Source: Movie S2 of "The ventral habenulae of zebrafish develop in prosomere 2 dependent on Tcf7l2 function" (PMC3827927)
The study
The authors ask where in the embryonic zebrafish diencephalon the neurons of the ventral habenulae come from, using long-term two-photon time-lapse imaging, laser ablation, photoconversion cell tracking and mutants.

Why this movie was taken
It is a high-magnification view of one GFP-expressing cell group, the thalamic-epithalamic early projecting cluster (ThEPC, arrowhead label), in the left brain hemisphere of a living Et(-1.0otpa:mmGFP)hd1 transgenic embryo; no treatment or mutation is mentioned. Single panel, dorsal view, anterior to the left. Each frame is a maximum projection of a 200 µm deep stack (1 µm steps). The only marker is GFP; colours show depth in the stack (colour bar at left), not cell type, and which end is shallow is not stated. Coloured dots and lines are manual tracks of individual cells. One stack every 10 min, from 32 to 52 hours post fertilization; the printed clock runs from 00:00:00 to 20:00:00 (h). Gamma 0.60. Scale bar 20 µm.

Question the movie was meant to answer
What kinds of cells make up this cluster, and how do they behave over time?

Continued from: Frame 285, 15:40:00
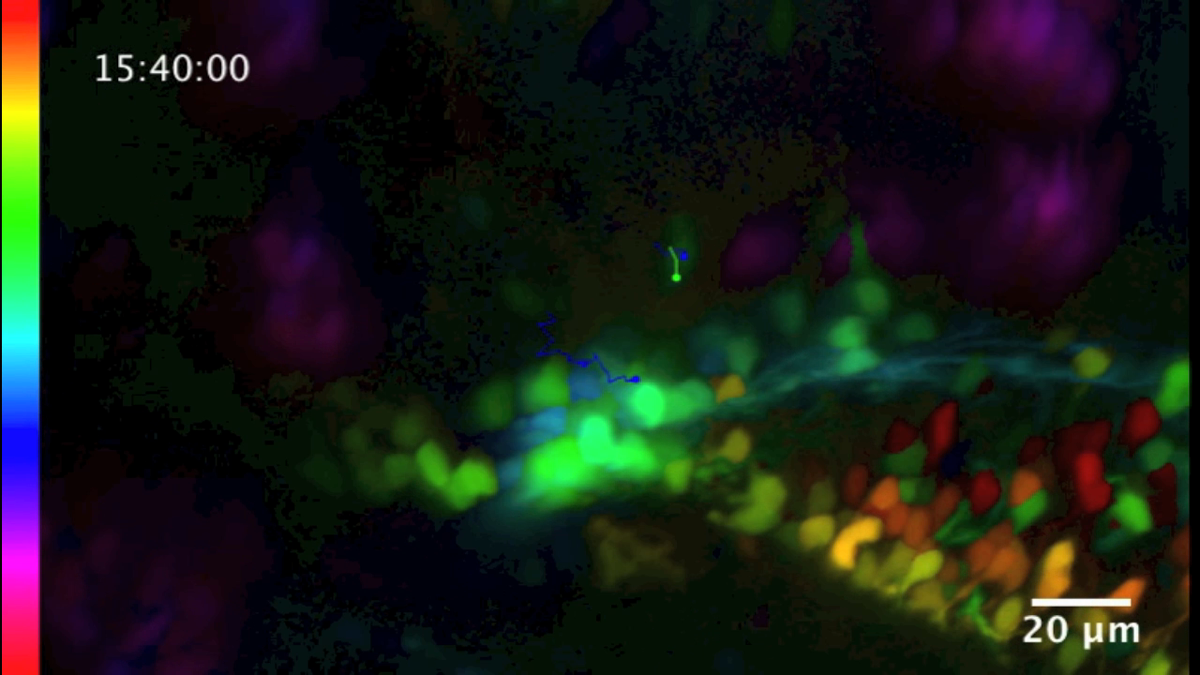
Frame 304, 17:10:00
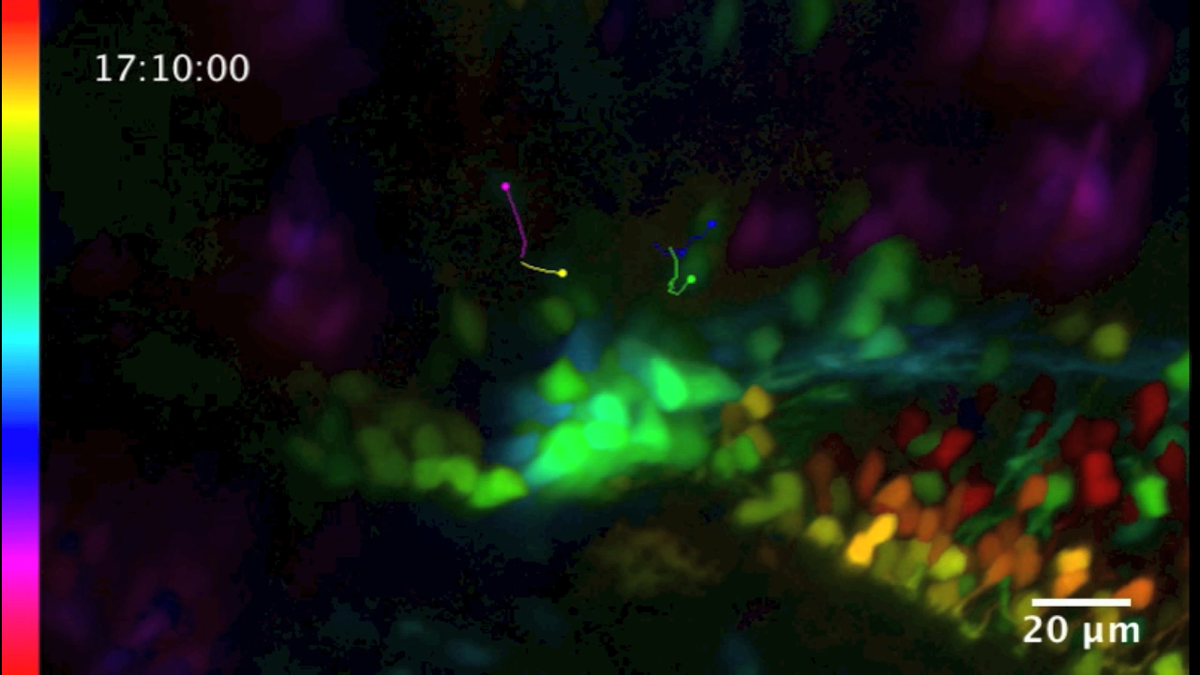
Progenitors medial to the ThEPC are still producing cells, and one division is now visible. Between about 16:00 and 16:30 a faint anteromedial cell shifts some 13 µm laterally and posteriorly, elongating on the way, then rounds up. It is two-lobed by 16:50 and two separate bodies by 17:00, and the daughters lie about 21 µm apart by 17:10. One runs medially at some 36 µm/h and the other posteriorly, faster than the earlier migrants, so tissue drift cannot explain it. Zebrafish retinal progenitors move quickly to the apical surface just before mitosis (PMC2791877). This cell instead moved away from the midline, so it may have divided off the ventricle, as some zebrafish forebrain progenitors do (PMC5356445), though the ventricular surface is not labelled here.

The earlier pair stays close until about 16:30, then separates to roughly 12 µm, with a dimmer gap between two bodies from 17:00, supporting division. Neither pair's fate is visible.

The second migrant barely moves before its track ends after 16:20, consistent with settling against the ThEPC. A neighbouring ThEPC soma elongates by 17:10, perhaps remodelling as cells pack together. Beside the tract, the tapered profile broadens into a cell-body-like shape, favouring a moving or reshaping cell over a new axon. The tract persists, and fine fibres along its lateral side become clearer.

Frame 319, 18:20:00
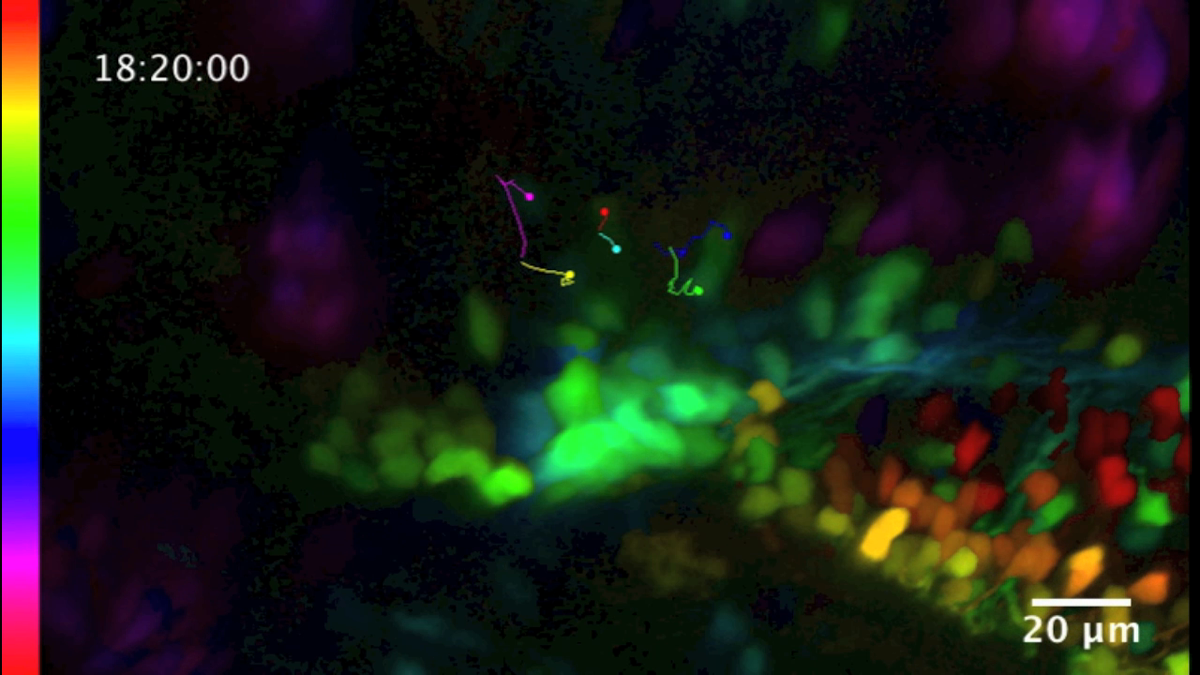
Progenitors medial to the ThEPC are probably still generating new cells. Two tracks start together at about 17:50, between the two earlier sister pairs, and lie about 8 µm apart by 18:20, one toward the midline and the other lateral and posterior. This would be a third division. A faint body now surrounds the medial end, but the lateral one is still too diffuse to show a clean separation.

The earlier daughters slow or turn. The more medial anterior daughter reverses after 17:50, moving about 7 µm posteriorly and laterally, so its medial run may have been a brief post-mitotic excursion and not a commitment to stay at the ventricle. Its sister shifts only 1–2 µm, no more than the roughly 2 µm posterior drift of nearby somata. The older pair stays about 12 µm apart while both cells move slightly posteriorly and laterally. None has reached the cluster.

ThEPC somata overlap more, probably through close packing, and the tract persists. Posteriorly, two constricted profiles smooth into single elongated bodies, favouring shape change or overlap over completed division.

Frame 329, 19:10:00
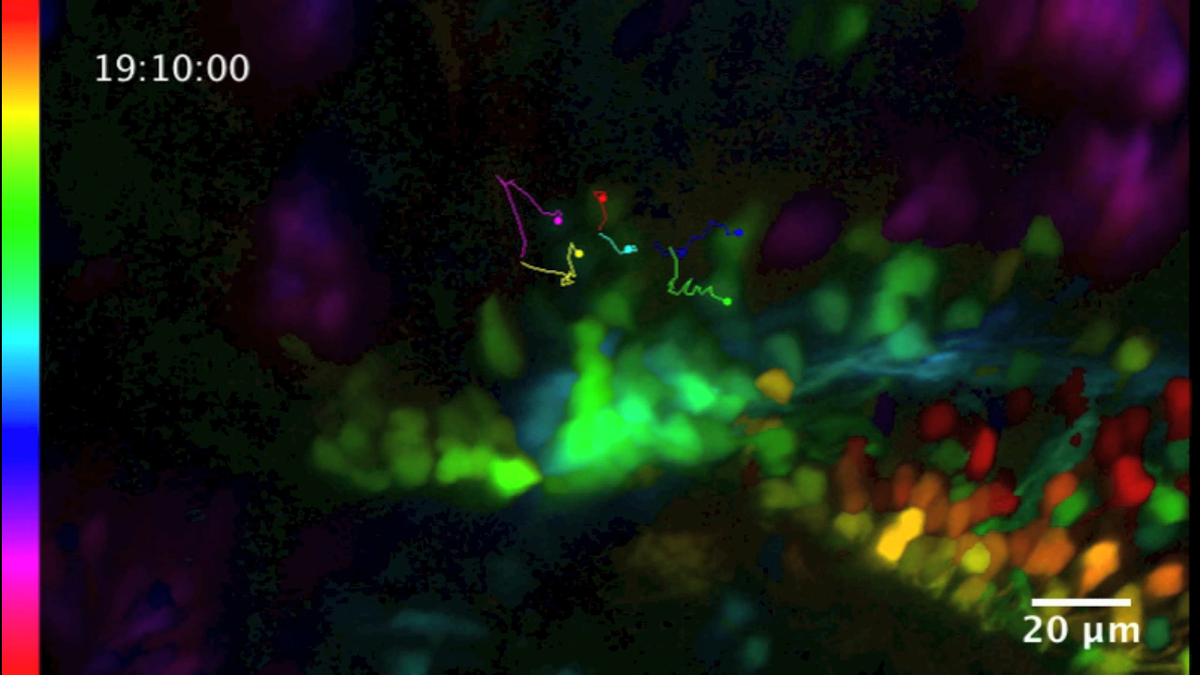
The new daughters medial to the ThEPC are still moving independently, and the direction each took after division does not predict where it goes. The anterior sisters converge from about 18 to 8 µm apart: one travels about 8 µm posteriorly and laterally, mostly before 18:40, while the other turns back about 5 µm medially. This weakens the idea that opposed paths mark one cell staying near the ventricle and one leaving. The newest pair separates to about 12 µm, and by 18:50 two faint bodies with a dimmer gap between them are visible, which supports division. In the oldest pair, the lateral daughter moves about 6 µm posteriorly and laterally, beyond the roughly 2 µm drift of its neighbours, while its sister barely exceeds drift. It is the best candidate for approaching the cluster, but it has not arrived.

At the cluster's medial edge, a ThEPC soma narrows and elongates, and a small medial cell now abuts it in a column. The small cell may be entering, though depth overlap could look similar. The axon tract persists.

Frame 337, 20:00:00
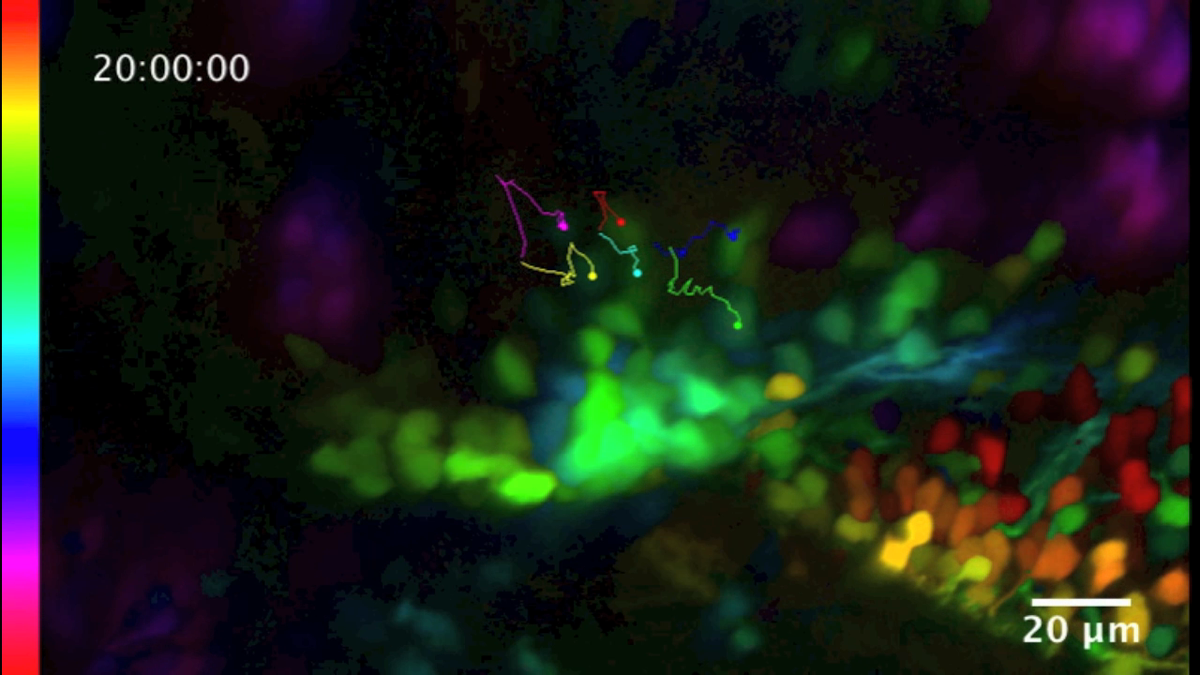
Newly born cells medial to the ThEPC are now moving toward it. The more lateral daughter of each presumed division travels about 4–5 µm laterally in 50 min, and the medial daughter of the newest pair does much the same. Nearby somata shift laterally by only about 1–2 µm, so this is probably active migration. The other two daughters barely exceed drift, so sisters can behave differently, though their fates remain unknown. The oldest pair's lateral daughter is closest to faint cells at the cluster's margin, but contact and integration are not resolved.

Anteromedially, a tapered cell rounds up as its medial end shortens and its body shifts laterally, as expected if a migrating cell withdraws its trailing process. The small cell in the medial column is now more distinct from the shortening ThEPC soma, which weakens the suggestion that it was entering.

The axon tract persists. By 52 hpf, the ThEPC thus appears to combine projecting neurons with migrating recruits, supplied at least partly by GFP-positive precursors that still divide.

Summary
The ThEPC appears to be a mixed population: early neurons lay down an axon tract while younger cells join from the medial side. At 00:00 about ten GFP-positive somata were present, at least two with a neurite entering a posterior bundle, and processes already ran straight back and along an arc toward the midline. These somata kept their neighbours while growth cone-like ends advanced posteriorly at about 20 µm/h (00:20–01:40, 03:10–04:40, 06:20–07:30, and again after 12:00) and along the arc from 00:50. A faint medial cell appeared by 05:50, moved toward the cluster at about 9 µm/h (tracked from 07:50), paused around 11:40, then edged closer by 14:10. An untracked anteromedial cell travelled 19 µm from 08:30 and abutted the cluster by 10:40. A second tracked cell, sister or follower of the first, abutted a ThEPC soma by 15:40. Medial precursors then divided, probably three times, with tracks parted by 15:40, 16:50 and 18:20. Their daughters took varied paths, but by 20:00 most were moving laterally, toward the cluster. The GFP-positive population grew, especially posteriorly, and packed closely, probably through a mixture of arrival, division and new expression, while the tract persisted throughout.

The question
The movie answers this in large part. It supports at least two cell types: projecting neurons, whose somata and axons are visible from 00:00 and whose axon ends can be followed, and medial precursors or young neurons that migrate toward the cluster (05:50–15:40). Some of those precursors still divide (15:40–18:50). The projecting neurons are clearest. Recruitment is fairly well supported, because the migrants' paths exceed local drift, but integration is not shown. Division is best seen in the second pair, where a faint cell rounds up and becomes two bodies by 17:00; the other two pairs also resolve into two bodies, by 17:00 and 18:50. GFP does not identify cell type, and this movie does not show whether any of these cells become ventral habenular neurons. The caption of a companion photoconversion movie from this study reports that some ThEPC cells do.

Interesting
First, sister cells can behave differently: by 20:00 some move laterally while others barely exceed drift, and initial direction predicts little. This could reflect unequal fates or local crowding. Confidence is low, with only three pairs. Sparse nuclear and membrane labelling, followed by fate markers, would test it.

Second, the earlier medial migrant is first seen close to where divisions are later tracked, suggesting one proliferative source supplies cells over many hours. One precursor moved away from the midline just before dividing, so part of this source may lie off the ventricle, as known for some zebrafish forebrain progenitors (PMC5356445). Confidence is moderate for the location and low for shared lineage. Photoconverting that area before 05:50, combined with EdU pulses and a label for the ventricular surface, would test it.

Third, GFP-positive cells become visible anterior to the cluster from about 07:30–08:10 and form a nearly continuous band by 17:10–20:00. One of the first moved into the cluster, but the rest could be further migrants, spreading ThEPC derivatives perhaps bound for the habenula, or a separate population switching on the transgene. The band is clear, but its origin is not. Photoconverting the ThEPC before the band appears would distinguish these.

